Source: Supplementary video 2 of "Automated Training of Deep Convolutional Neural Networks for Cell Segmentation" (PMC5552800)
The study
The authors train a neural network to find cells in bright-field images. The training labels are made automatically from fluorescent nuclear and cytoplasmic stains added only after the time-lapse has ended. The trained network is then applied to the earlier, unstained images.

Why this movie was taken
It is one of two sample videos showing the segmentation on the time-lapse. Human lung carcinoma cells (given as H299), seeded at low density on a glass-bottom 96-well plate, were filmed unstained with a 10x objective. No drug treatment is described. Grey is bright-field; the paper says the segmentation result is overlaid, so the green lines should be software-drawn outlines, not fluorescence. Single panel. Images were taken every 10 min overnight; the last 44 time points were analysed, matching the 44 frames here (about 7 h). No clock or scale bar is visible in the frames supplied. Which well and site are shown is not stated.

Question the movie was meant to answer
How do the software outlines compare with the cells visible in bright-field, from frame to frame?

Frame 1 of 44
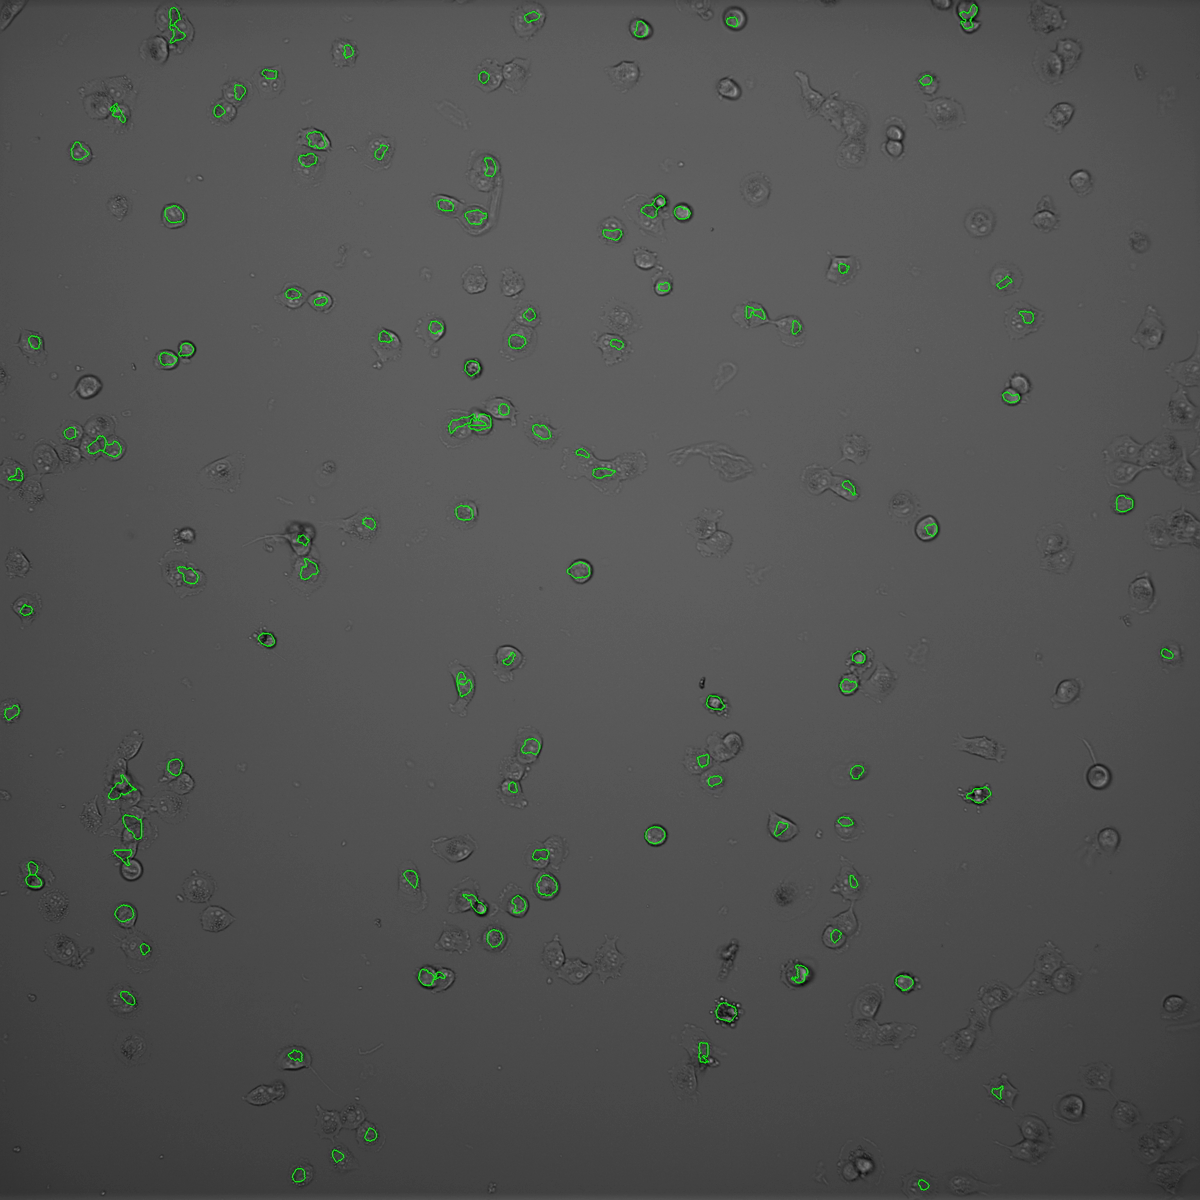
These lung carcinoma cells (given as H299, probably the p53-null line H1299) live by gripping the glass: integrin adhesions anchor them, actin pushes out flat lamellae, and myosin pulls the rear along. Spread cells are thin and bend light weakly, whereas cells that round up, to divide, before attaching or when dying, become thick and stand out. No drug is described, so the movie should follow ordinary crawling, contact and perhaps division, and test whether a network can find unstained cells through those shape changes.

The population is now sparse and mixed. Some cells are spread, with granular cytoplasm and ruffled or tapered margins; others sit in small clusters or touching pairs, and many are smooth and round. A single frame cannot separate mitotic from poorly attached cells, and pairs need not be sisters. A few dark, shrunken bodies with knobbly edges are probably dying cells.

Most outlines lie well inside spread cells, roughly where the nucleus should be, so they probably mark nuclei rather than cell borders. In round cells they nearly reach the margin, as little cytoplasm shows around the nucleus. Many intact cells, especially flat ones, carry no outline, while some probable dying cells do, so outline number is not cell number.

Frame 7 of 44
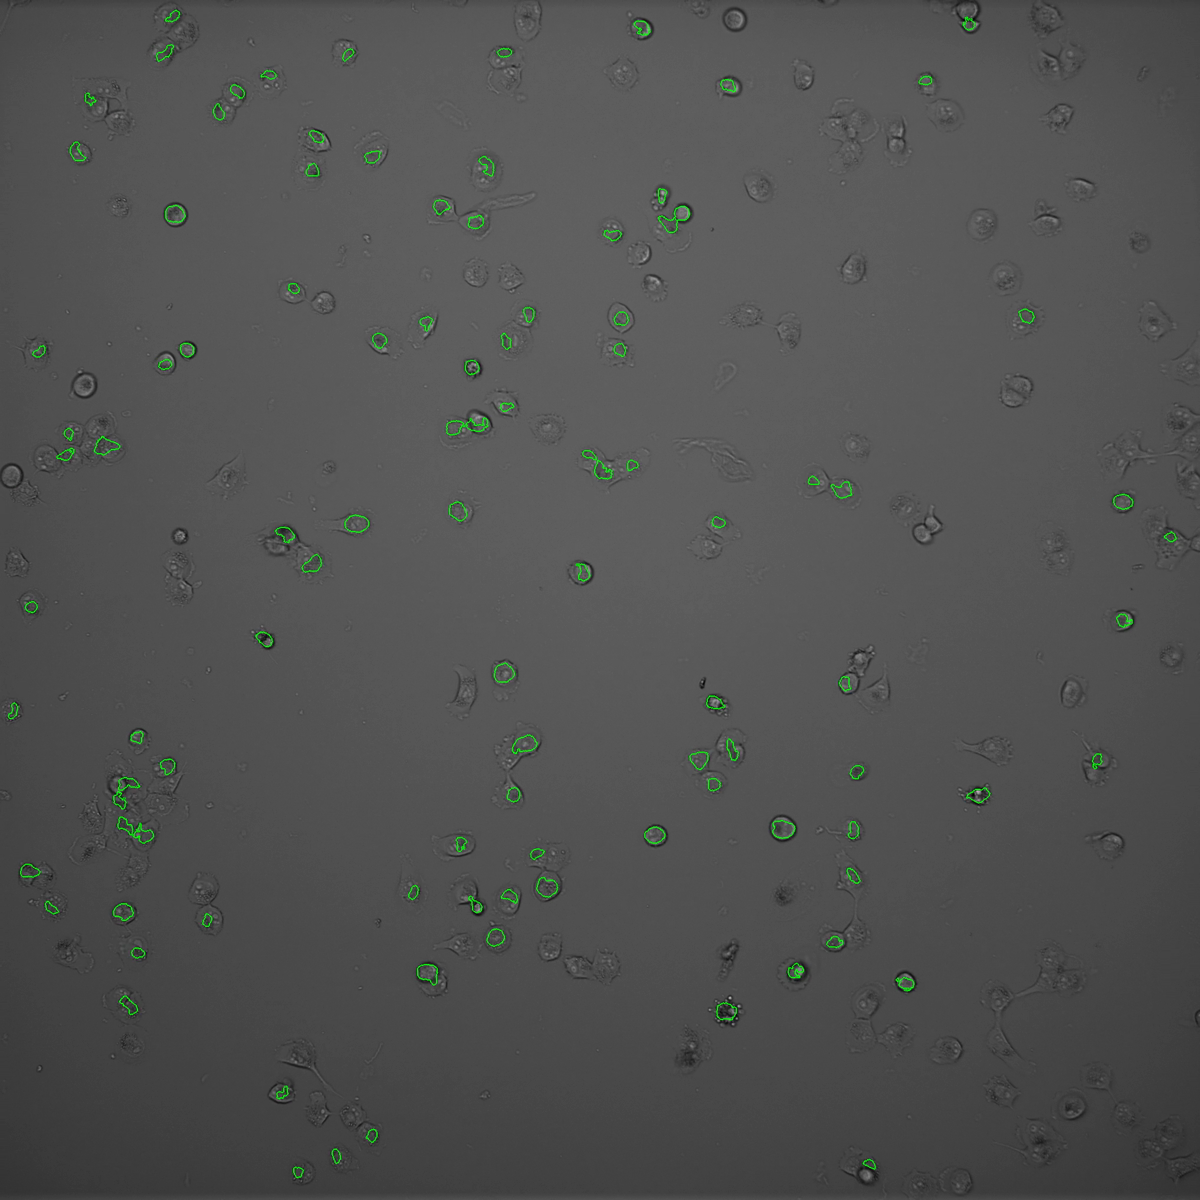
Some of these cells are cycling. At the lower end of the left-hand cluster, a smooth round cell becomes two stacked round bodies within the first 10 min, and both flatten over the next few frames. Right of centre, a rounded cell stays a smooth sphere to frame 4, then is two touching bodies by frame 5, and one daughter soon pushes out a blunt protrusion. That fits mitosis: cortical myosin keeps the cell round, an actomyosin ring pinches it in two, and the daughters rebuild adhesions and respread. A touching round pair farther right flattens against a straight shared border, so these are probably recent sisters. In the lower middle, an angular spread cell has rounded up, probably entering mitosis, although detachment could look the same.

Other cells crawl only short distances, reshaping lamellae and stretching tails. Several knobbly, shrunken bodies hardly move, which supports death rather than division for them.

Outlines enlarge to fill the newly rounded cell, yet come and go on flat cells that persist, so their loss does not mean cell loss.

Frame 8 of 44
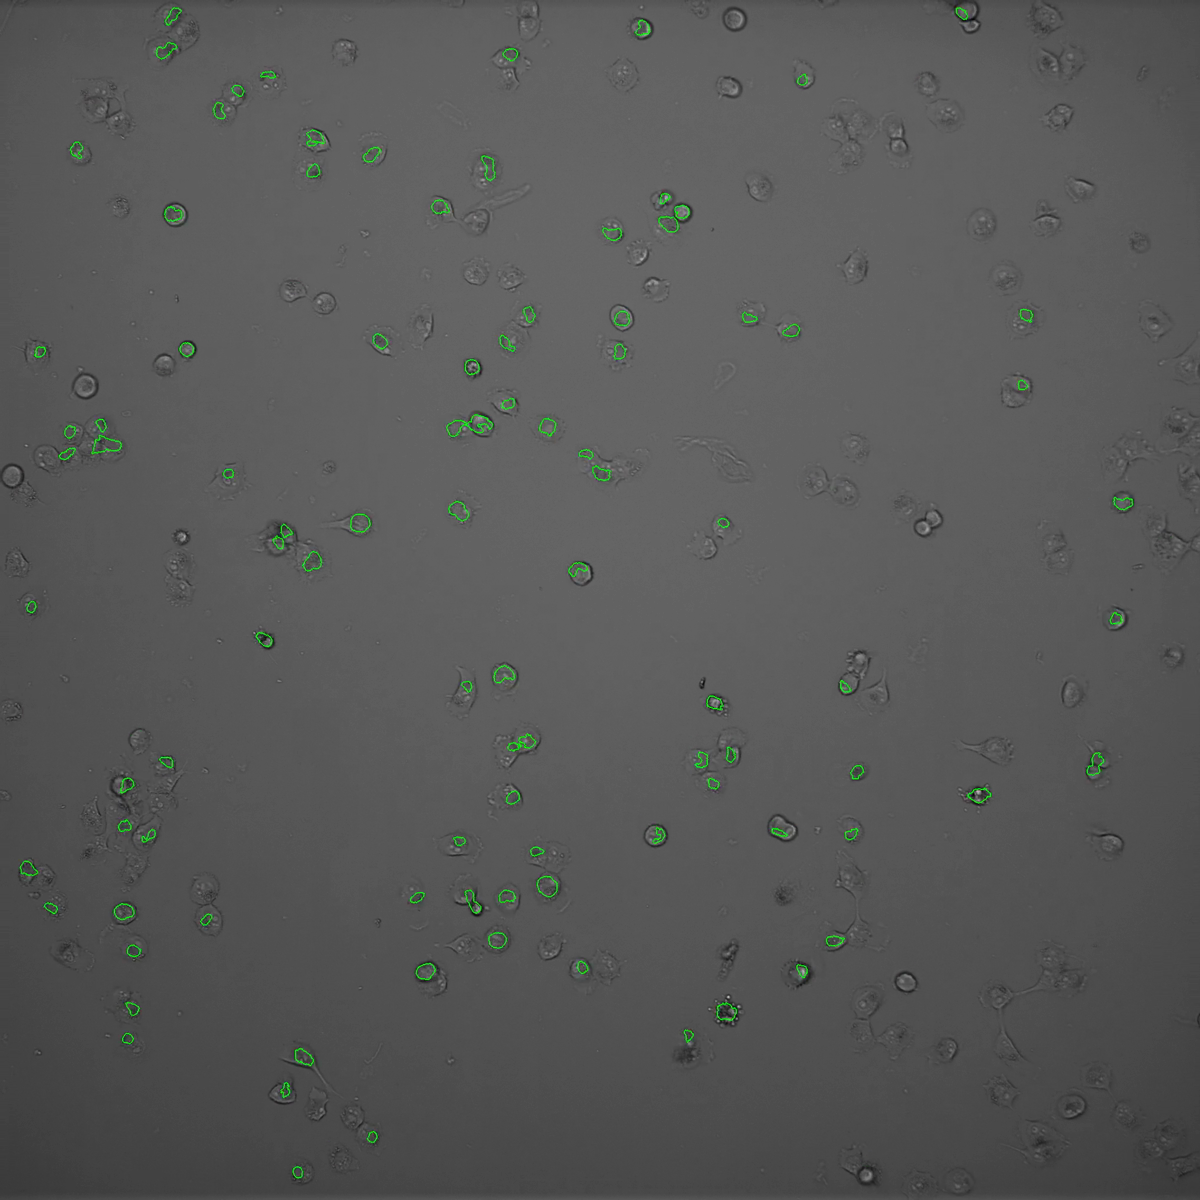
A large smooth round cell in the lower middle is probably starting to divide: within one interval it has lengthened and taken on a notched, two-lobed shape. Spindle elongation in anaphase and an actomyosin ring tightening at the equator would do this, though a large cortical bleb could look similar until two separate daughters appear. An oval cell at the top edge also now looks like two stacked lobes, another candidate division.

Spread cells are remodelling their grip. Left of that dividing cell and slightly above it, a cell has lost the narrow tail that reached its upper neighbour and now has a broader, fringed margin; probably rear adhesions let go and myosin drew the tail in. A little higher, another cell has drawn in its thin skirt and become rounder, which could be early mitotic rounding or simple retraction.

The outline covers only part of the two-lobed cell, and some unchanged smooth round cells lose theirs, so dropout is not limited to flat cells.

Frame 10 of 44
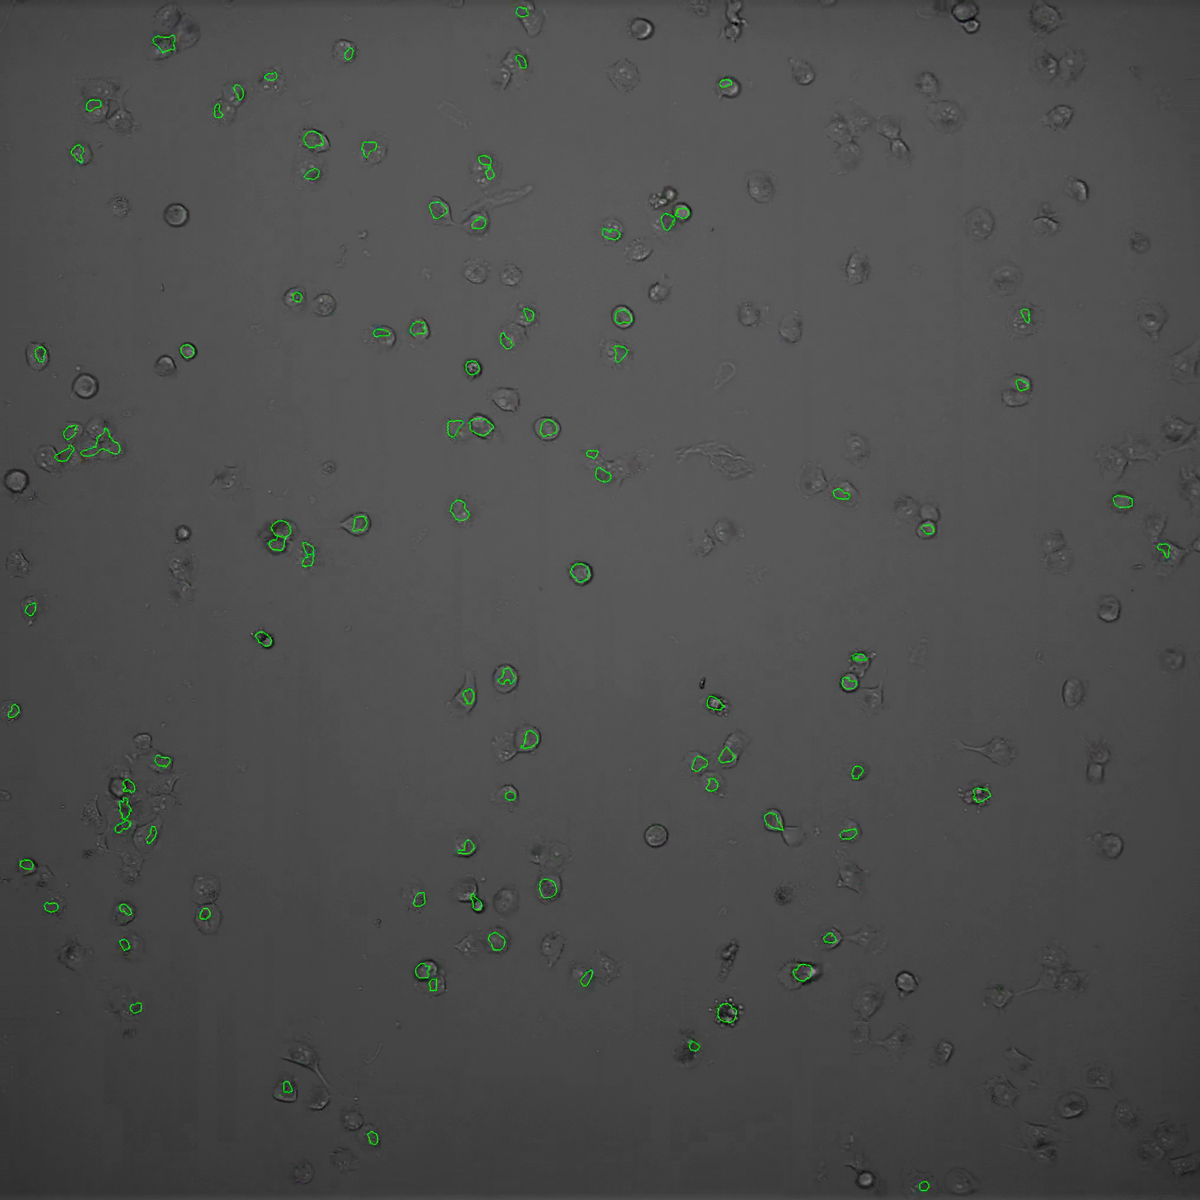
The notched round cell in the lower middle was dividing. One interval later it is two bodies, and now the daughters have moved apart until only a narrow waist joins them, already looking flatter. That makes a cortical bleb unlikely: an actomyosin ring has probably closed down to a thin intercellular bridge, though final abscission is not resolved here. Segmentation outlined both bodies, then only one daughter.

Elsewhere cells are letting go of the glass or of each other. The tailed cell left of centre shortens its tail step by step. At lower right, the thin strand joining two cells of a chain parts within one interval, leaving the lower cell spindle-shaped and free; probably the strand gave way as the two pulled apart. Another rounded cell in the lower half does the reverse, spreading into tapered ends.

At the top edge, a smooth sphere turns lobed in one interval and is two bodies in the next, with a dark knob and small tags between them. Such violent blebbing can accompany apoptosis, but two bodies with intact, smooth margins fit a strongly blebbing division better.

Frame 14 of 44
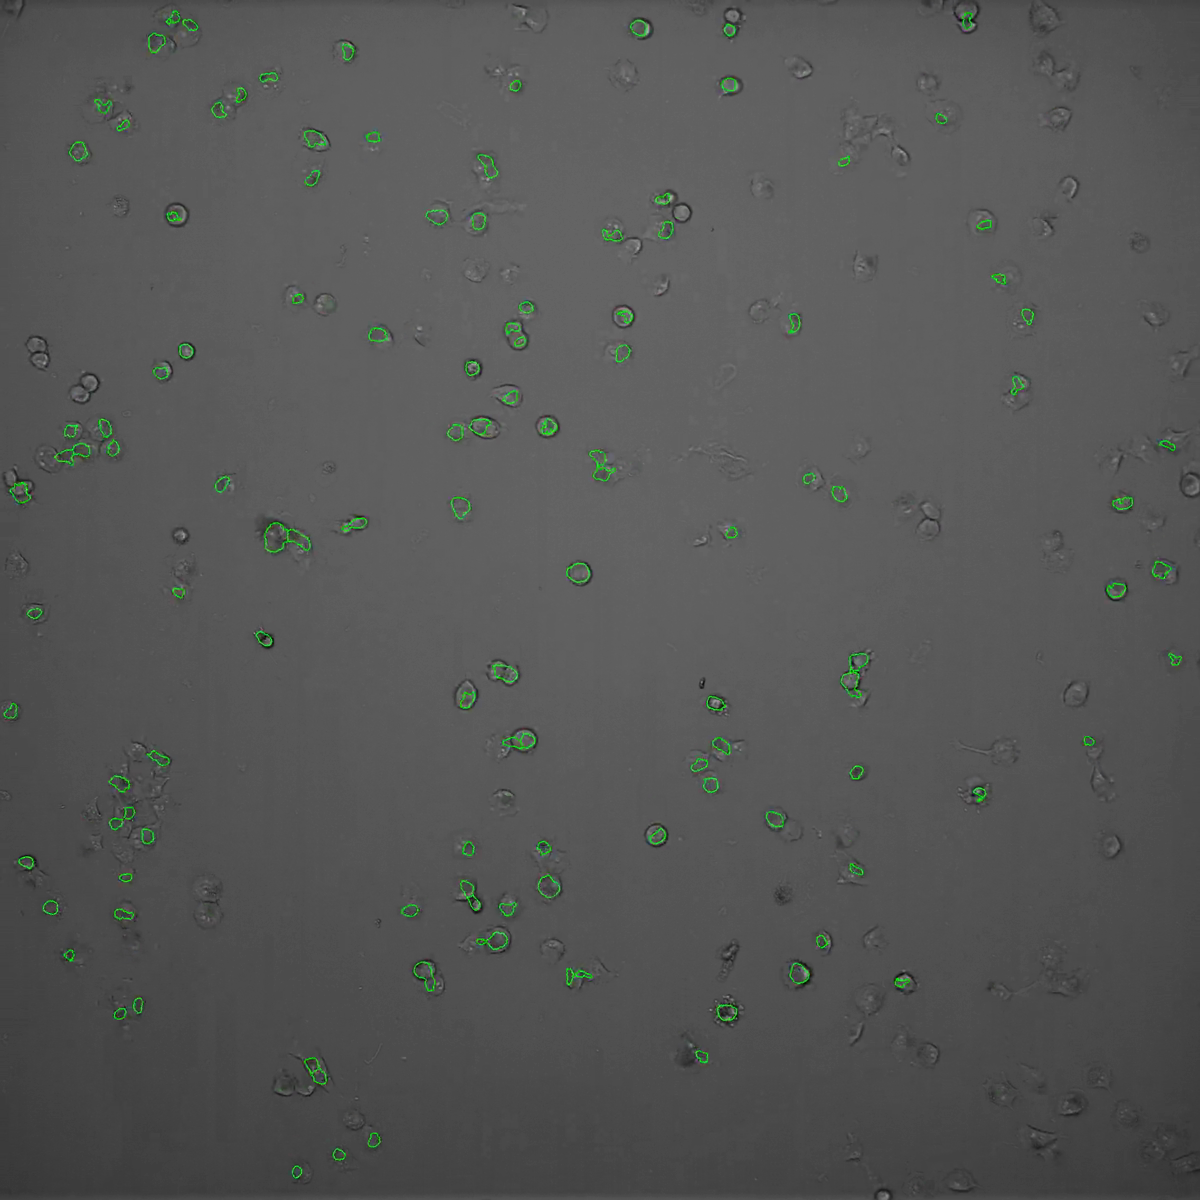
Several cells pass from rounding into cytokinesis during these 40 min. Near the left edge, two smooth round cells each become touching pairs by frame 12. Above them a third, still angular at frame 10, is a sphere by frame 12 and two bodies by frame 14, so rounding to split took only 20–40 min. The pairs stay round, as young daughters do before they rebuild adhesions. Left of centre, a cell that stayed round for several frames turns two-lobed only in the last. The slow wait and fast split fit a spindle checkpoint holding the cell until its chromosomes attach, then anaphase and ring contraction. Below and left of that cell, another pulls in its pointed extension and rounds, perhaps entering mitosis. The tailed cell left of centre, once its tail is in, pinches into two unequal round bodies by frame 13 and then a stretched, two-lobed form, probably daughters that start respreading at once.

At the top edge, the two bodies left by the violent blebbing are now smooth and round, as intact sisters would be.

The segmentation leaves both sharp left-edge pairs unoutlined, and merges the dark stacked pair into one outline.

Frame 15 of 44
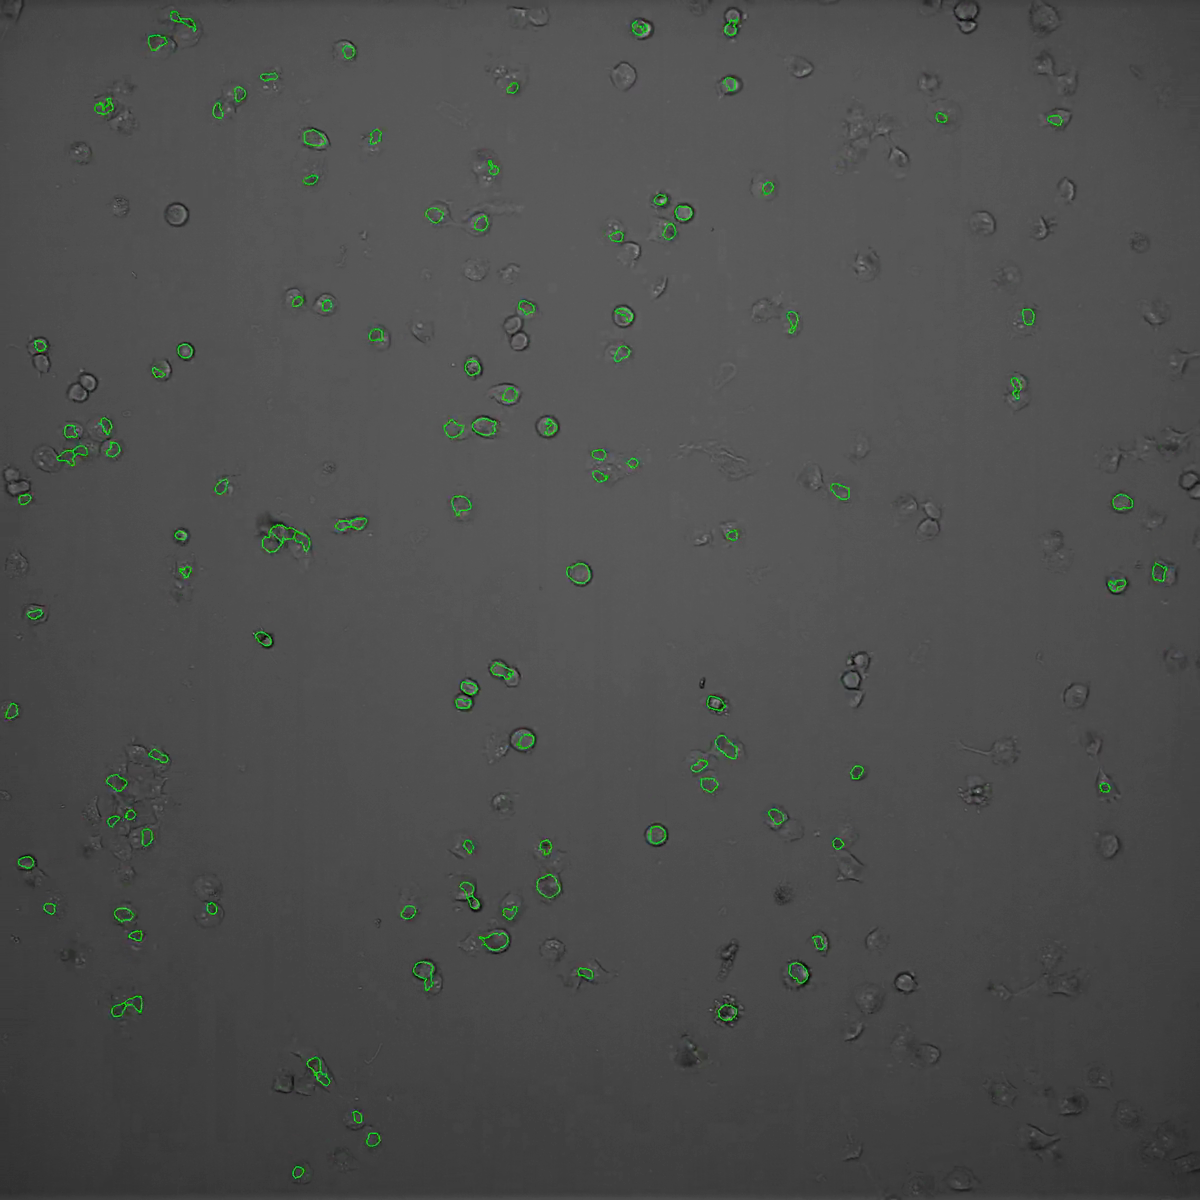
The rounded cell left of centre that had just pulled in its pointed extension was indeed entering mitosis: within this interval it goes from one oval body to two compact, touching bodies. Sister chromatid separation and actomyosin ring contraction probably both fell inside these 10 min, whereas its two-lobed neighbour just above stays two-lobed, and a finished split is not yet visible there. Higher up, a dumbbell-shaped cell has resolved into two distinct round bodies with a sharp cleft, as expected when the ring nears closure, and a round cell at the right edge looks newly notched, perhaps starting to divide.

Near the top, a flat cell with an irregular margin has become smoother and rounder. That could be adhesion release before mitosis or plain retraction; only a later split would tell.

Segmentation gives the new daughters left of centre one outline each, but drops both outlines on the dumbbell's daughters just as they become clearest by eye.

